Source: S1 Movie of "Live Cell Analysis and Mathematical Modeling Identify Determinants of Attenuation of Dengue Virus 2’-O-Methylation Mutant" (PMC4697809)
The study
The authors built a fluorescent dengue virus (DENV) and human A549 reporter cell lines to follow, in the same living cultures, virus replication and spread and the cells' interferon response. They combine imaging and flow cytometry with mathematical modelling.

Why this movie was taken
It is part of the basic description of the wildtype reporter virus in the reporter cells. A549-IFIT1deGFP cells carry the interferon-stimulated gene IFIT1, under its own regulatory elements, fused to a destabilized GFP (green; short-lived, half-life about 2 h). The virus, DENV-faR (DENV-2 strain 16681), encodes the far-red protein TurboFP635 (red), which marks infected cells; it is fused to a capsid fragment said to contain a nuclear localization sequence. Cells were infected at a low dose (MOI 0.2 TCID50/cell) for 1 h and washed. Single panel, overlay of green and red fluorescence; one frame every 30 min. The printed clock gives hours post infection (h p.i.), 1 to 73 h. No scale bar is stated.

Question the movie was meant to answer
When and in which cells does each reporter appear, and how do the two signals relate in individual cells and across the field over time?

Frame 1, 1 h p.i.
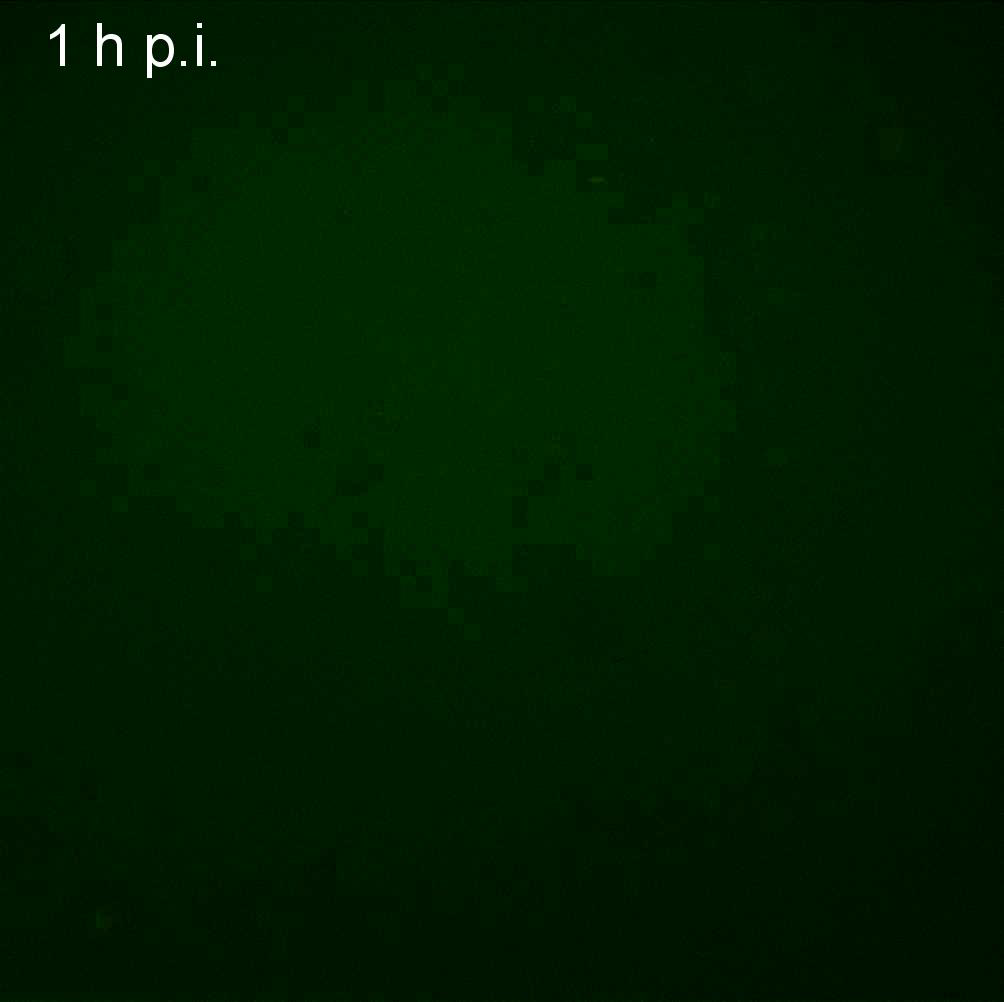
The culture is a layer of A549 human lung epithelial cells, washed after an hour with dengue virus, and it will show a race between viral spread and innate defence. From other work, dengue enters by endocytosis and releases its positive-strand RNA, which is translated into a polyprotein and copied on ER-derived membranes. TurboFP635 is made with the viral proteins, so it marks cells that are expressing the viral genome, not merely carrying virions. RIG-I-like receptors sense the viral RNA and, through MAVS and IRF3, induce interferon. IFIT1 can be switched on directly by IRF3 in an infected cell, or by secreted interferon through JAK-STAT in a neighbour, so timing and co-expression may help separate these routes. Because the deGFP fusion is short-lived, it reports recent IFIT1 expression. At this dose, Poisson statistics predict that fewer than a fifth of cells are infected initially, leaving many potential bystanders.

At 1 h, neither programme is detectable: even brightened, no cell-shaped IFIT1-deGFP or nuclear TurboFP635 signal stands out. The broad central glow is probably uneven background, not a responding patch, and the few specks are too small or indistinct to call cells. Virus is presumably still entering or beginning translation, below detection.

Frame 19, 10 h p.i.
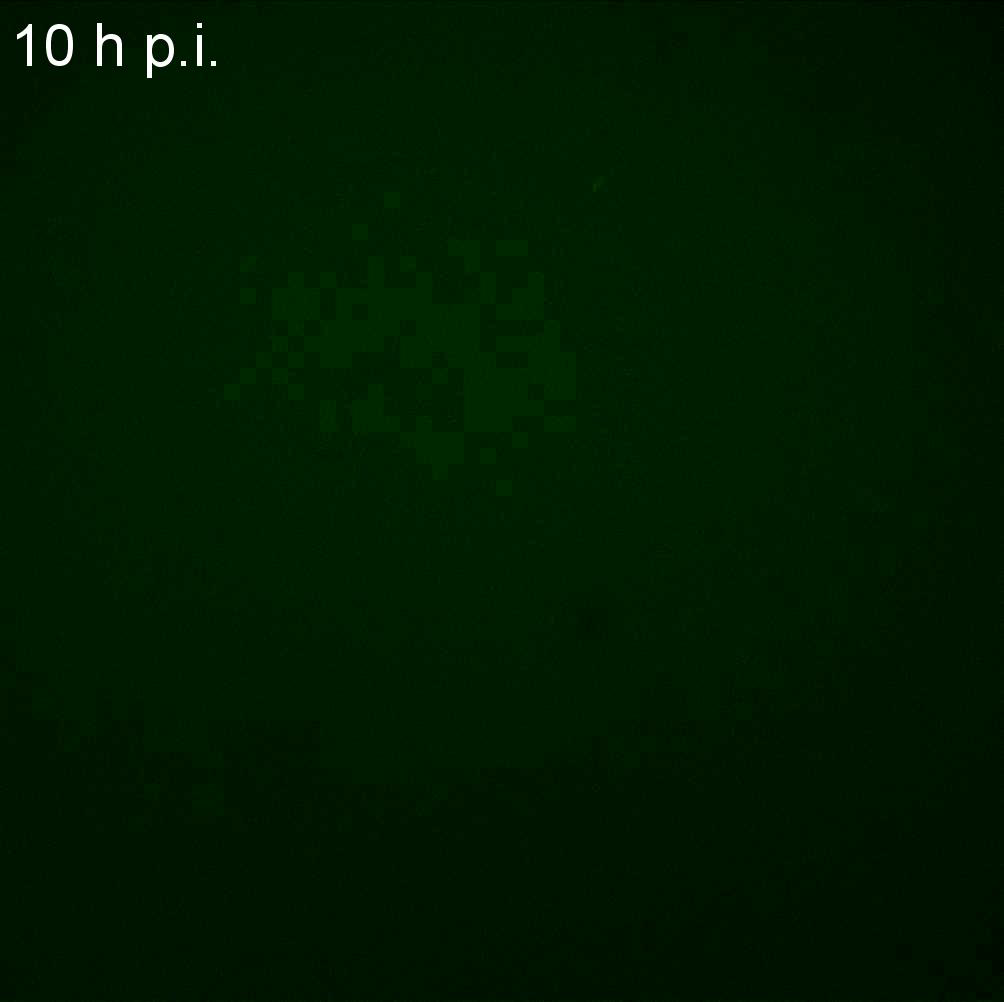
Through 10 h, the infected cells remain in the silent phase of the dengue cycle: no nuclear TurboFP635 and no cell-shaped IFIT1-deGFP rises above background, even in the brightened frame. The diffuse central glow waxes and wanes without resolving into cells, which supports reading it as uneven background rather than a responding patch.

Silence does not mean that nothing is happening. From other work, dengue's incoming genome is translated within hours, but RNA replication usually becomes substantial only around 10–12 h or later, and TurboFP635 must then mature and accumulate. Replicating RNA is probably still scarce and partly shielded in ER-derived vesicles, giving RIG-I-like receptors little to detect. The absence of deGFP also argues against strong early IFIT1 induction by the inoculum, for instance by interferon carried over with it, although a weak or brief response would be missed at this sensitivity.

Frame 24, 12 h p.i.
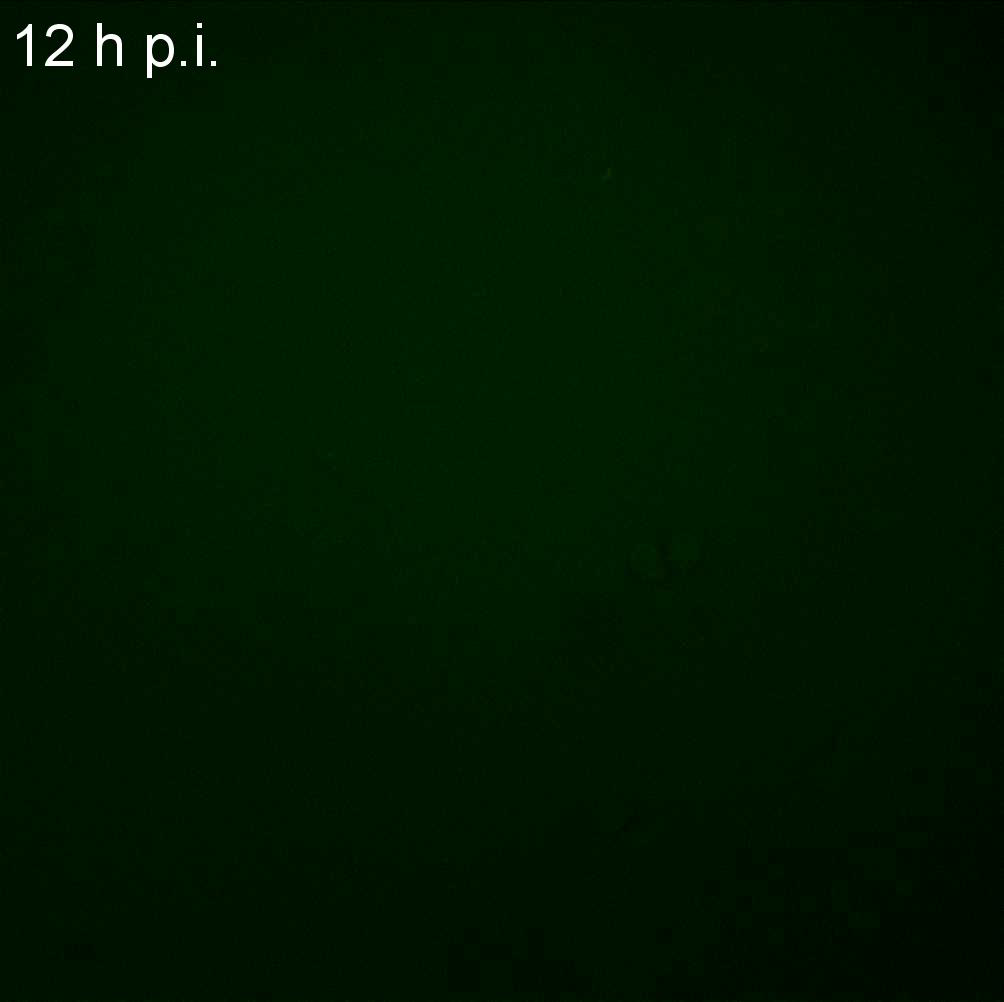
Neither programme has visibly switched on by 12 h: no nucleus shows TurboFP635 above background, and no cell shows a sustained rise in IFIT1-deGFP. The diffuse glow weakens slightly across the field as a whole, so it is better read as declining background than as deGFP decaying in responding cells.

What does come through, barely, is the uninfected-looking cell layer itself. A faint rounded cell outline appears right of the centre and is followed within about half an hour by a close pair, which could be a cell rounding up and dividing, since A549 cells keep proliferating in culture. Loosely attached or dying cells would look similar, and a signal this faint is probably autofluorescence or basal reporter rather than IFIT1 induction.

If RNA replication is now accelerating in the first infected cells, its products have not yet yielded enough mature TurboFP635, or triggered enough IFIT1 expression, to be seen.

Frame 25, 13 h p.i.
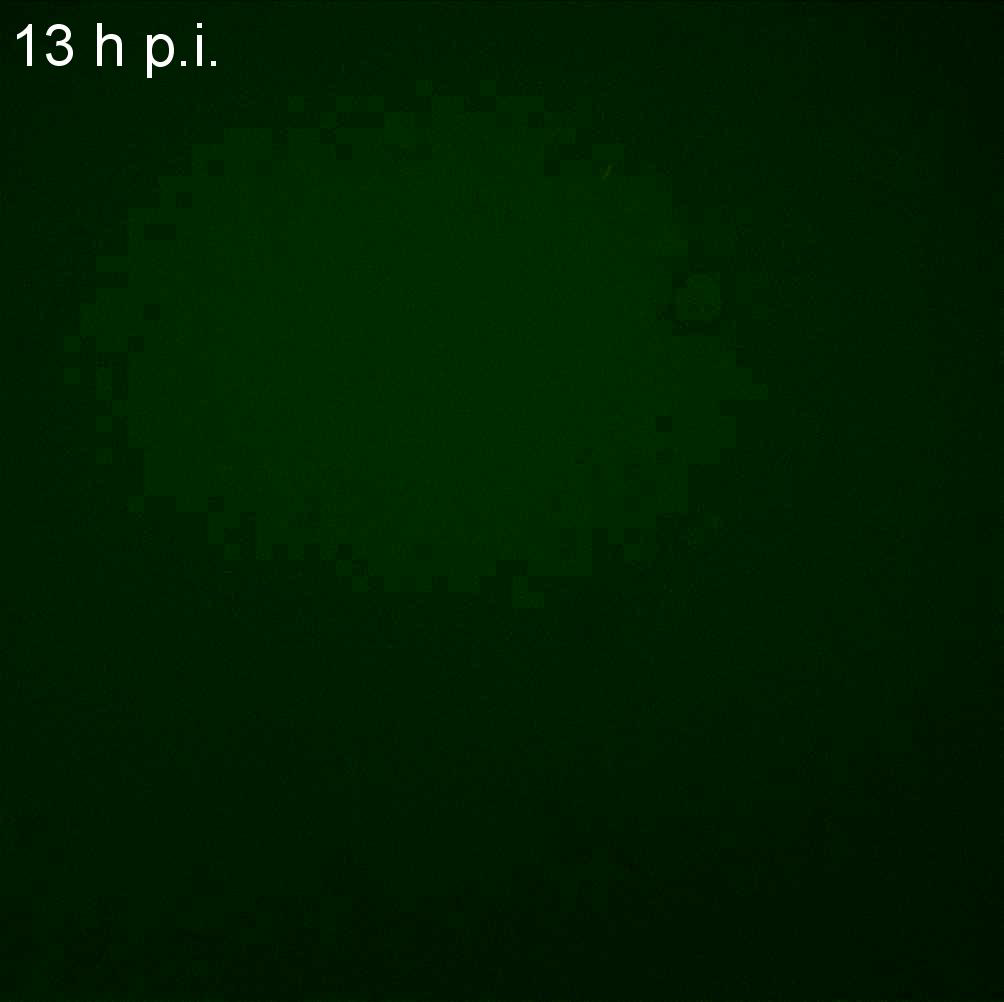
The culture still shows neither a detectable interferon response nor viral protein expression at 13 h: no nucleus carries TurboFP635, and no group of cells gains IFIT1-deGFP. The broad central glow brightens again, but smoothly and without cell outlines, so it is not an IFIT1 response. Its rebound means the dip at 12 h was fluctuation rather than the steady background decline I suggested.

The close pair of rounded cells has faded by now, as daughters would if they flattened back into the layer after division, while a single faint round cell stands out elsewhere, right of centre. It may be another cell rounding for mitosis, or a loose cell that has drifted; one sighting cannot decide, and its signal is too weak to call induction.

Any infected cells are probably still building up viral RNA and protein below detection. Interferon, if already secreted, has not visibly activated the bystanders.

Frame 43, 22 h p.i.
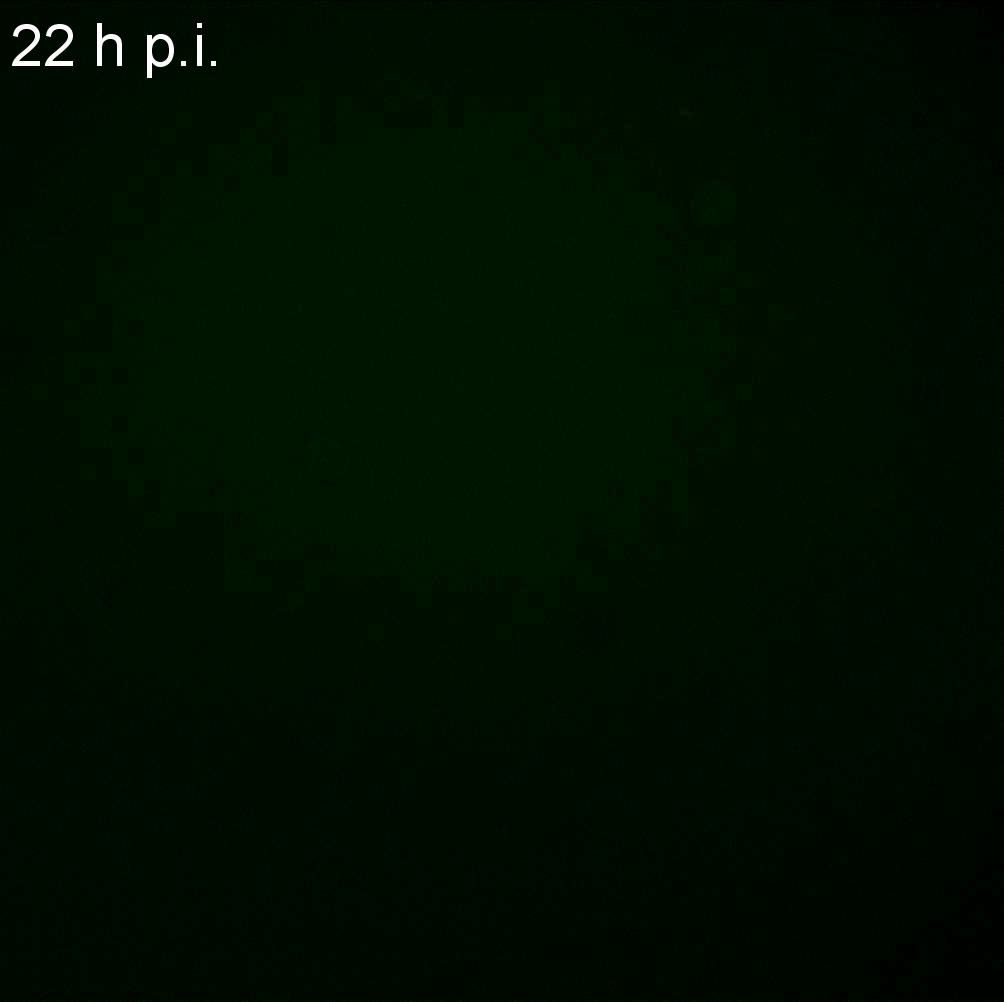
Neither the virus nor the interferon response has visibly broken through by 22 h: no nucleus accumulates TurboFP635, and no cell or cluster gains lasting IFIT1-deGFP. The diffuse glow drops abruptly between 19 and 20 h, then partly recovers, without resolving into cells. It loses about half or more in some 1.5 h, faster than a 2 h half-life readily allows, so this is background changing, not responding cells shutting IFIT1 off.

Faint round cells still appear at changing places in the layer, including two at 22 h. They fit cells rounding for division, or loose cells, better than induction, but none can be followed through a division.

In other dengue infections, RNA replication is well under way by now and the first progeny are often being released. Infected cells here are therefore probably replicating virus with TurboFP635 still below detection. The lack of deGFP suggests that RNA sensing remains weak, delayed or antagonised by viral proteins, and that little interferon has reached bystanders.

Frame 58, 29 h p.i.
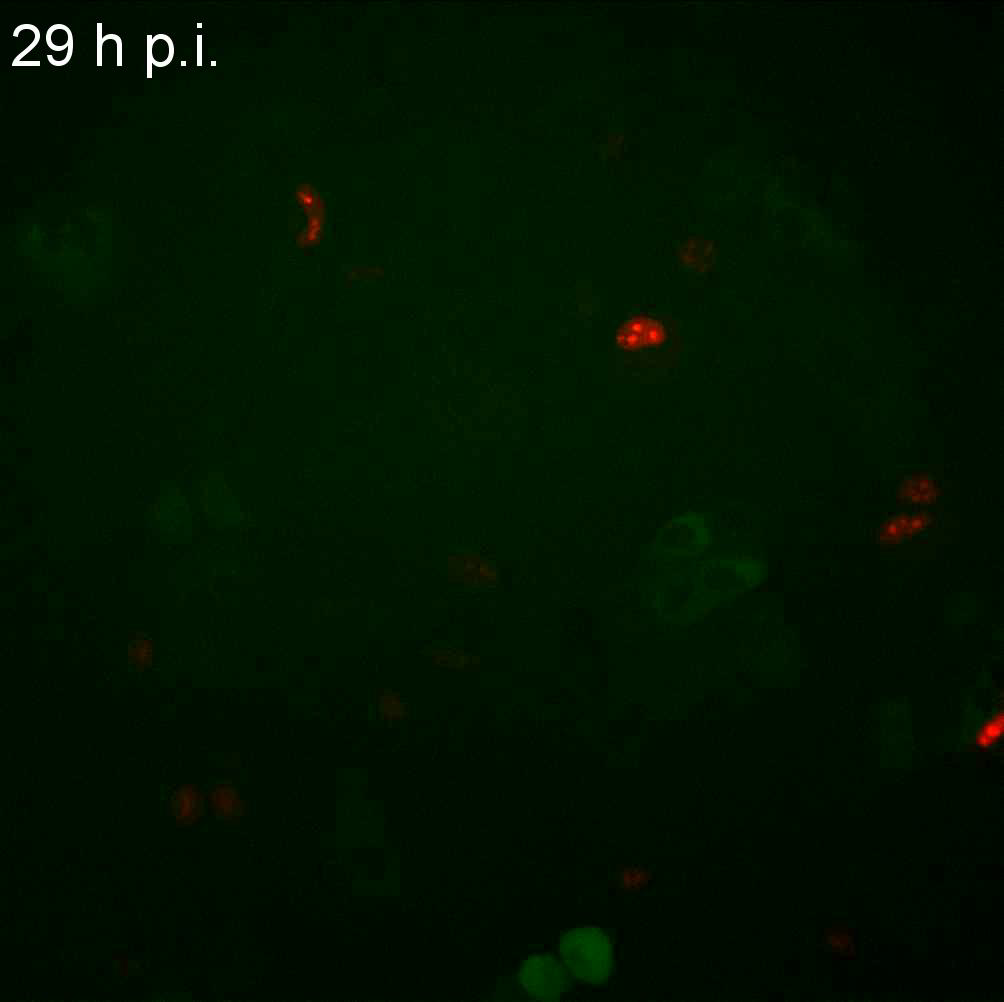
Both programmes become visible here, largely in different cells. Infected cells cross the TurboFP635 threshold first: a faint nucleus appears at 23 h, a few are clear by 26 h, and well over a dozen by 29 h, while the earliest keep brightening. Bright spots within nuclei are probably nucleoli, which dengue capsid binds in other work. The staggered onset fits asynchronous first-round infections; progeny released now would need many more hours to show.

IFIT1-deGFP follows at about 26 h in isolated cells, filling cytoplasm around dark nuclei as expected for IFIT1, then in small groups. These cells lack clear TurboFP635, and the brightest infected nuclei mostly lack surrounding deGFP; one at the edge of the field is ambiguous. Responders are probably bystanders receiving interferon, although infected cells that restrained viral expression early would look alike. Dengue NS5 promotes STAT2 degradation, which could keep infected cells silent.

One spread responder is replaced by two bright, rounded cells, consistent with division; rounding would also concentrate its deGFP.

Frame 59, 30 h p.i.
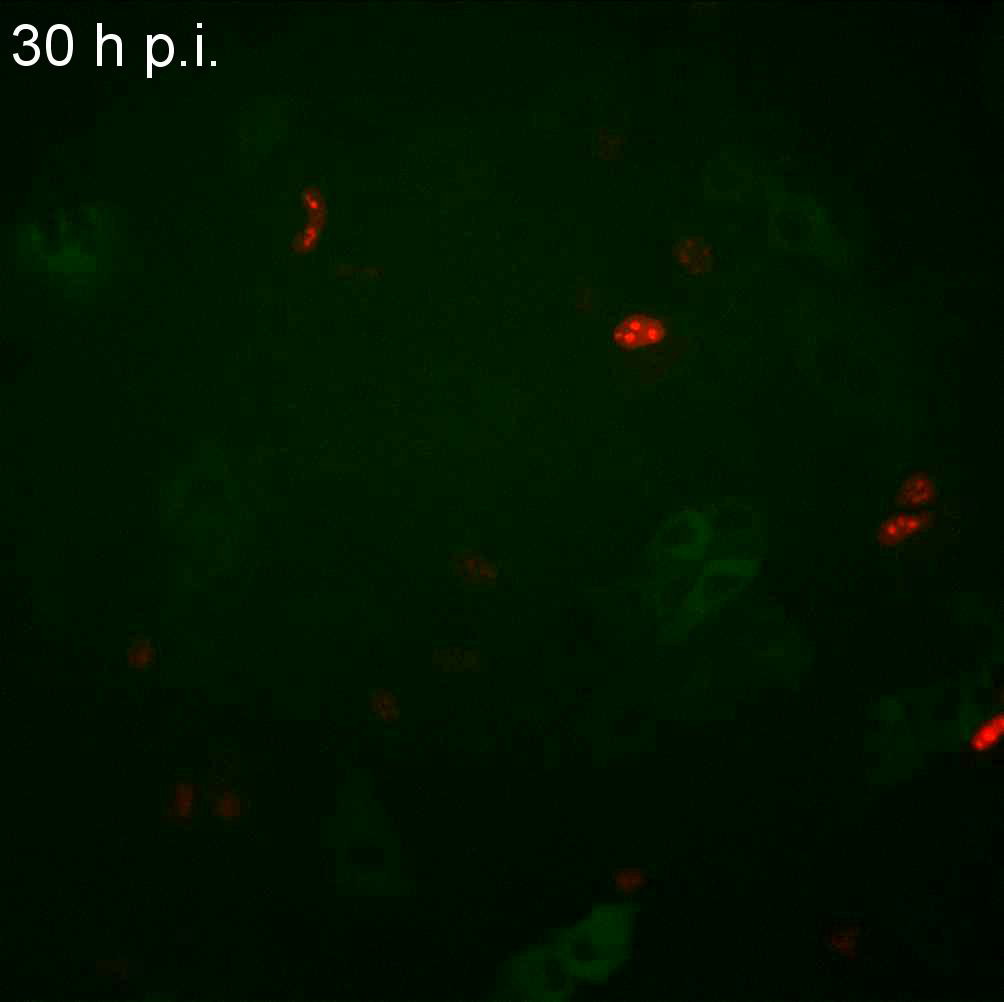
The responding cell at the bottom of the field has most likely completed division. The two bright, rounded cells of 29 h have flattened within about half an hour into a pair of adjoining cells, each with IFIT1-deGFP in the cytoplasm around a dark nucleus. Their dimming is probably mostly geometric, as the same protein spreads through a thinner cell; degradation with a 2 h half-life would remove only about 15% in this time, even if synthesis stopped. IFIT1 expression therefore did not visibly prevent division.

Elsewhere the response recruits a few more cells weakly, including a faint neighbour in the central-right group and cells beside the bright infected nucleus at the edge. That placement would suit local interferon from an infected cell, but responders also lie away from bright infected nuclei, so the source remains open.

Infected cells are largely the same ones, but viral expression is still climbing steeply in some: the adjacent pair at the right gains about 40% in TurboFP635 in this half hour, against less than 20% in the brightest cell. Infected cells still lack clear deGFP, so the two programmes remain mostly separate.

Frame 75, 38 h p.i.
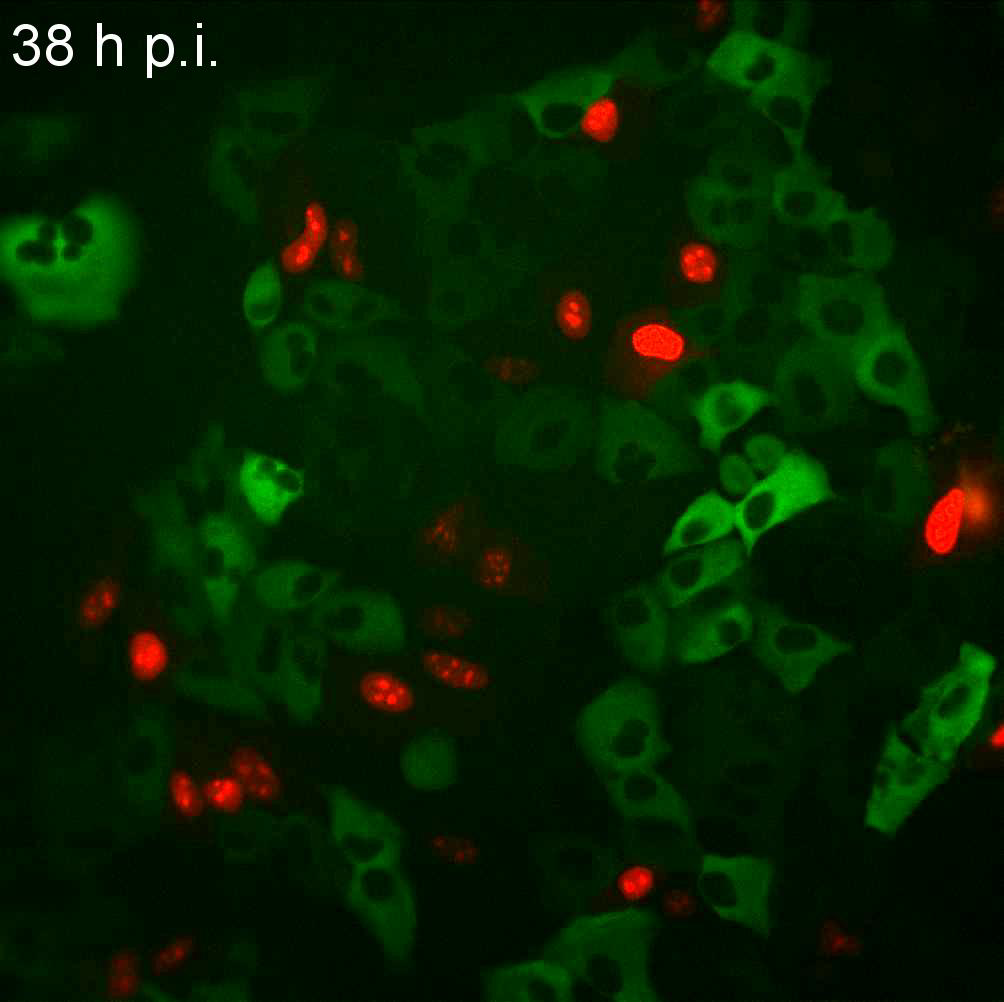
The interferon response now spreads through the culture as viral expression deepens. IFIT1-deGFP rises from a few weak cells to several dozen, with broad recruitment from about 34 h. Because the fusion is short-lived, this needs sustained synthesis. Graded, near-simultaneous onset in neighbouring cells fits secreted interferon acting through JAK-STAT, and responders probably now outnumber the first-round infections expected at this dose, so most are likely bystanders.

Infected nuclei brighten, and those above a fixed brightness more than double, from about 9 to 22; the brightest cell also carries some TurboFP635 in its cytoplasm. Part of this rise is faint nuclei of 30 h becoming stronger. New nuclei beside established ones could be late first-round infections or early local spread.

Infected cells still lack clear deGFP even when touching responders. Exposed to probably the same interferon yet still making viral protein, they seem blocked in signalling, supporting but not proving STAT2 antagonism.

The upper cell of the right-hand infected pair condenses beside debris at 36 h, then becomes a blurred glow that stays against its partner: probably a dying cell lifted off the layer but still attached. A responder near the bottom left rounds at 32 h and leaves two adjoining cells, consistent with division despite IFIT1.

